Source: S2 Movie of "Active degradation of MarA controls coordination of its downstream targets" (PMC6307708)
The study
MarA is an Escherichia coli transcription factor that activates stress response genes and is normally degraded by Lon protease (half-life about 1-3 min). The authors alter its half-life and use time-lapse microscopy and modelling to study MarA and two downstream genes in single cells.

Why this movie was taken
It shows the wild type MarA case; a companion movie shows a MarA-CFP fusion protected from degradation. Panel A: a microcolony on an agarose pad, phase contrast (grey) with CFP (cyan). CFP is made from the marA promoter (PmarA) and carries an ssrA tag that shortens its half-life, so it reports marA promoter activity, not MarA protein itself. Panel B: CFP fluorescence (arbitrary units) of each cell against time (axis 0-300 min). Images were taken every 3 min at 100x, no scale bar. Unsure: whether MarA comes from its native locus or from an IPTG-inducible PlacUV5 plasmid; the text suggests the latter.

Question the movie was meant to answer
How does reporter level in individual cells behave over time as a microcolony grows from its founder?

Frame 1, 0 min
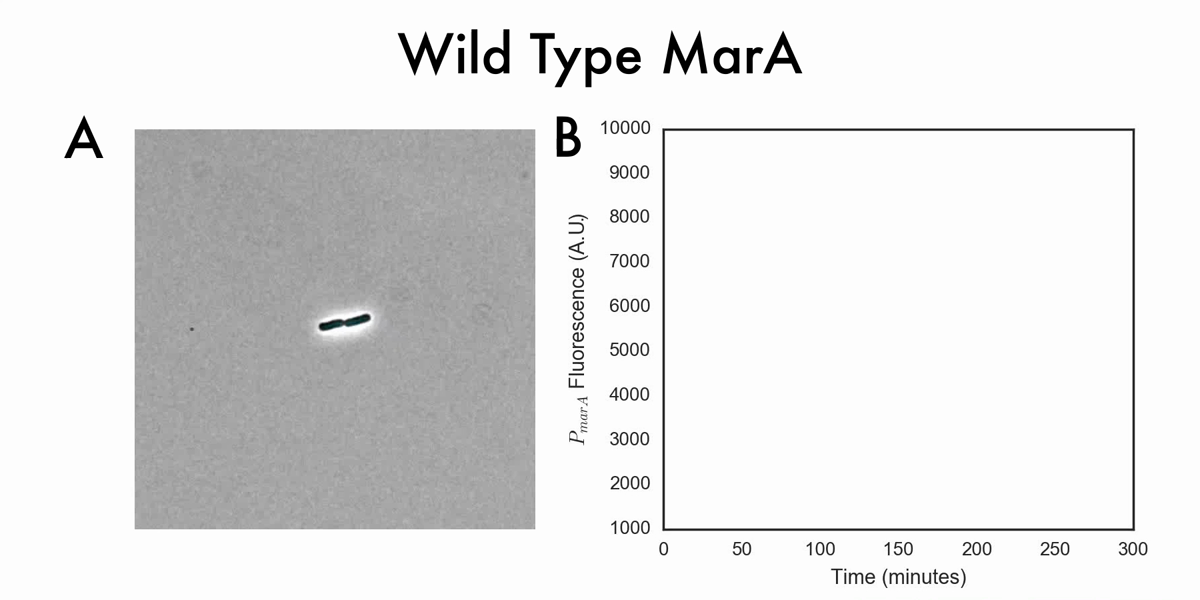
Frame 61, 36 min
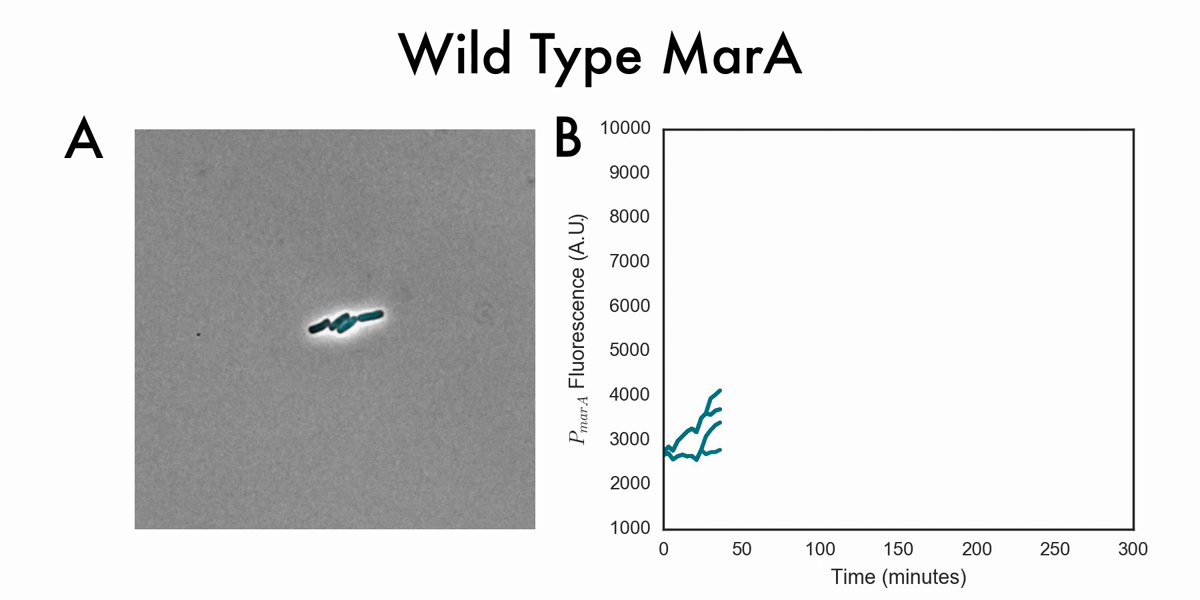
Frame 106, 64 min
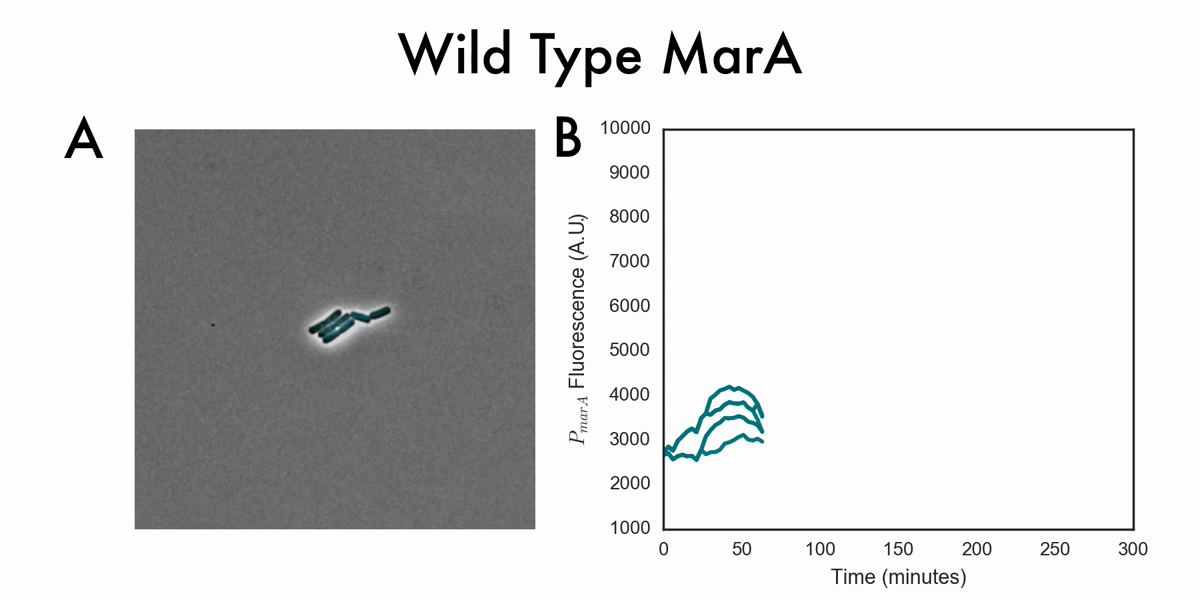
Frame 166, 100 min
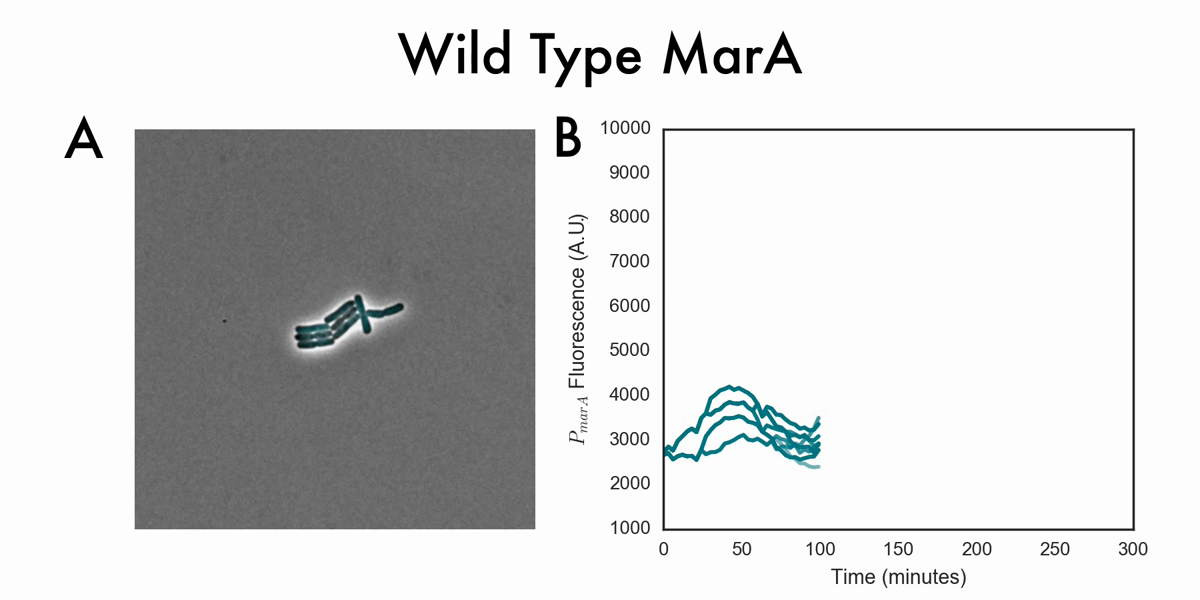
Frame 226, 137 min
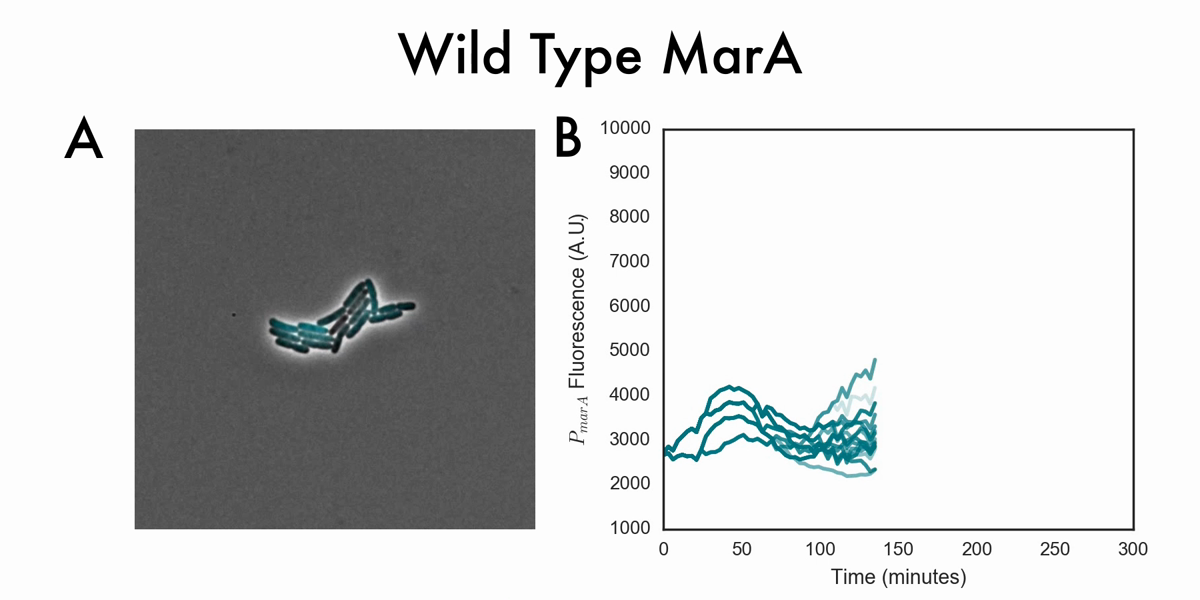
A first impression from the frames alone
After subtracting a plausible dark-cell floor, the early fall matches growth dilution alone, as if net CFP synthesis had almost stopped and the ssrA tag removed little. Earlier notes argued that synthesis continues because the top trace loses only about 15% over 67-94 min while dilution should remove about a third. That used raw units. Rods with almost no visible CFP later read about 2,100-2,500, so about 2,100 units may be camera offset plus autofluorescence. With that floor, the top trace falls from about 1,600 to 1,050 over 67-94 min (about a third), and from about 2,000 near 52 min to about 1,050 near 94 min (nearly half). Colony doubling of about 43 min predicts almost the same losses. This reverses the earlier conclusion: either the promoter nearly shut off and CFP-ssrA is effectively stable (for example, the protease is saturated), or residual synthesis happens to offset proteolysis. It would also make the early pulse about threefold and the final cell-to-cell range well above threefold. The trace values are seen; the floor is inferred.

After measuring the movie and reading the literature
Early reporter fall matches dilution only with guessed background
In one microcolony the early drop in the marA reporter can be made to look like pure dilution by growth if 2,100 units are subtracted, but that number coincides with the movie's display black level and the four founding cell families did not fade alike.

The reporter is CFP made from the marA promoter and tagged for proteolysis. In this one colony all four founding lineages dim after an early peak. The first reader subtracted 2,100 units as background and concluded that dimming equals dilution, as if synthesis had nearly stopped and the tag did little. The test that would decide, a reporter-free control or raw CFP images, is not available.

The arithmetic holds. The uppermost trace goes from 4,115 at 51 min to about 3,230 at 93; area doubles in 50 min, so dilution leaves 0.56, and a 2,100 floor gives 0.56. Read by rank, 3 of 4 levels at 90 min also fit.

But ranks are not lineages. The two upper traces meet at 60-63 min. In panel A the brightest family at 54 min no longer clearly leads at 93, so the uppermost trace probably joins two families. In the dimmest family one daughter brightens from 20 to 30 grey levels between 69 and 93 min while the brightest family fades; their ratio goes from about 0.44 to 0.8. Without synthesis it should hold steady. Three of four families could be followed, with differing masks, so this is approximate.

The darkest branch disagrees too. It keeps at most 0.34 by 93 min and 0.11 by 117 min with a 2,100 floor, against 0.58 and 0.42 from dilution. Dilution alone would need a floor of 1,520-1,870 there and 1,960-2,320 for the uppermost trace. No one floor serves both, so a floor that makes the bright trace pure dilution demands extra loss, by proteolysis or bleaching, in the dark one.

The number itself has a mundane source. In 3 of 3 clean frames, cyan reaches zero at 2,104-2,135, so cells near 2,100 look black because the display starts there. If black tracks the pad, 2,100 could still be right, and the lowest trace bottoms twice at about 2,136. Against that, if exposures match, the fusion movie plots CFP at 515-650, Fig 2F reaches below 2,000, and the text calls fluorophores well above background. A lower floor means synthesis continued.

The ordinary reading is a tagged reporter following changing, lineage-specific promoter activity, perhaps with a pad-transfer transient, since the fusion movie dips early too. Mechanism is untested. Verdict: arithmetic confirmed, generalisation to all lineages not confirmed, interpretation unsupported.

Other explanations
1) The finding: floor near 2,100, promoter nearly off and CFP-ssrA effectively stable in all lineages. For: uppermost trace and 3 of 4 ranks fit. Against: one dim daughter brightens in the same window, and the darkest branch falls about 0.035 per min, 2.5 times dilution. About 5%.

2) Floor near 2,100 with lineage-dependent synthesis, active or slow tag. For: fits bright and dark branches; a standard ssrA-tagged GFP has a 6 min half-life (PMC9097571). Against: no independent support for the floor, and near-dilution fading is then coincidence. About 15%.

3) Any floor, slow removal (overloaded protease) with a similar synthesis rate in all cells. For: floor-free rank slope 0.66-0.79 is near the dilution value 0.61. Against: ranks are not lineages, and the dim-to-bright cyan ratio changes. About 10%.

4) Optical or outgrowth transient after transfer to the pad. For: the fusion movie also falls early, and three traces step down together at 57-63 min. Against: traces rise later under the same imaging. A likely contributor, about 30%, not exclusive.

5) Segmentation at division causes the 57-63 min step. Plausible; not testable here.

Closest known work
Nearest: PMC4725842 (passages opened), same lab and same type of PmarA-cfp-ssrA reporter. Same: single-cell reporter dynamics; tag added to raise temporal resolution; residual dynamics may be intrinsic to the reporter. Differs: the passages read give no half-life, floor or dilution test. Left as new: only an unproven decay-rate comparison in one colony.
PMC9097571 (passages opened): GFP with the E. coli ssrA tag has a 6 min half-life (14 min in BL21 Star), untagged 565 min. Differs: GFP, another strain and plasmid.
PMC4038550 (passages opened): reporter dark noise exceeds autofluorescence and needs an empty-vector control. Same caution applies; mainly B. subtilis.
PMC5257004 (searched inside for background and half-life): nothing relevant found.
PMC3784492 (abstract only): model of stochastic pulsing in the mar network; no reporter decay.

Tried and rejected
Floor from colony-mean cyan over time: dropped, different pairs of times gave inconsistent zeros. Per-cell calibration after 84 min: unreliable, watershed merges cells and colour bleeds. A floor-free rank regression: its fixed point ranges from 439 to 1,757 depending on which dark trace is used, and panel A shows ranks are not lineages. A colony-mean row in a check rests on an eye-estimated value and is not used. Absolute retention per lineage from cyan: not quoted, because overlay gain may change between 54 and 93 min; only within-frame ratios are used. Pad background from panel A: exactly zero, uninformative. Searches for a half-life of this CFP-ssrA and for SuperSegger's own paper found neither.

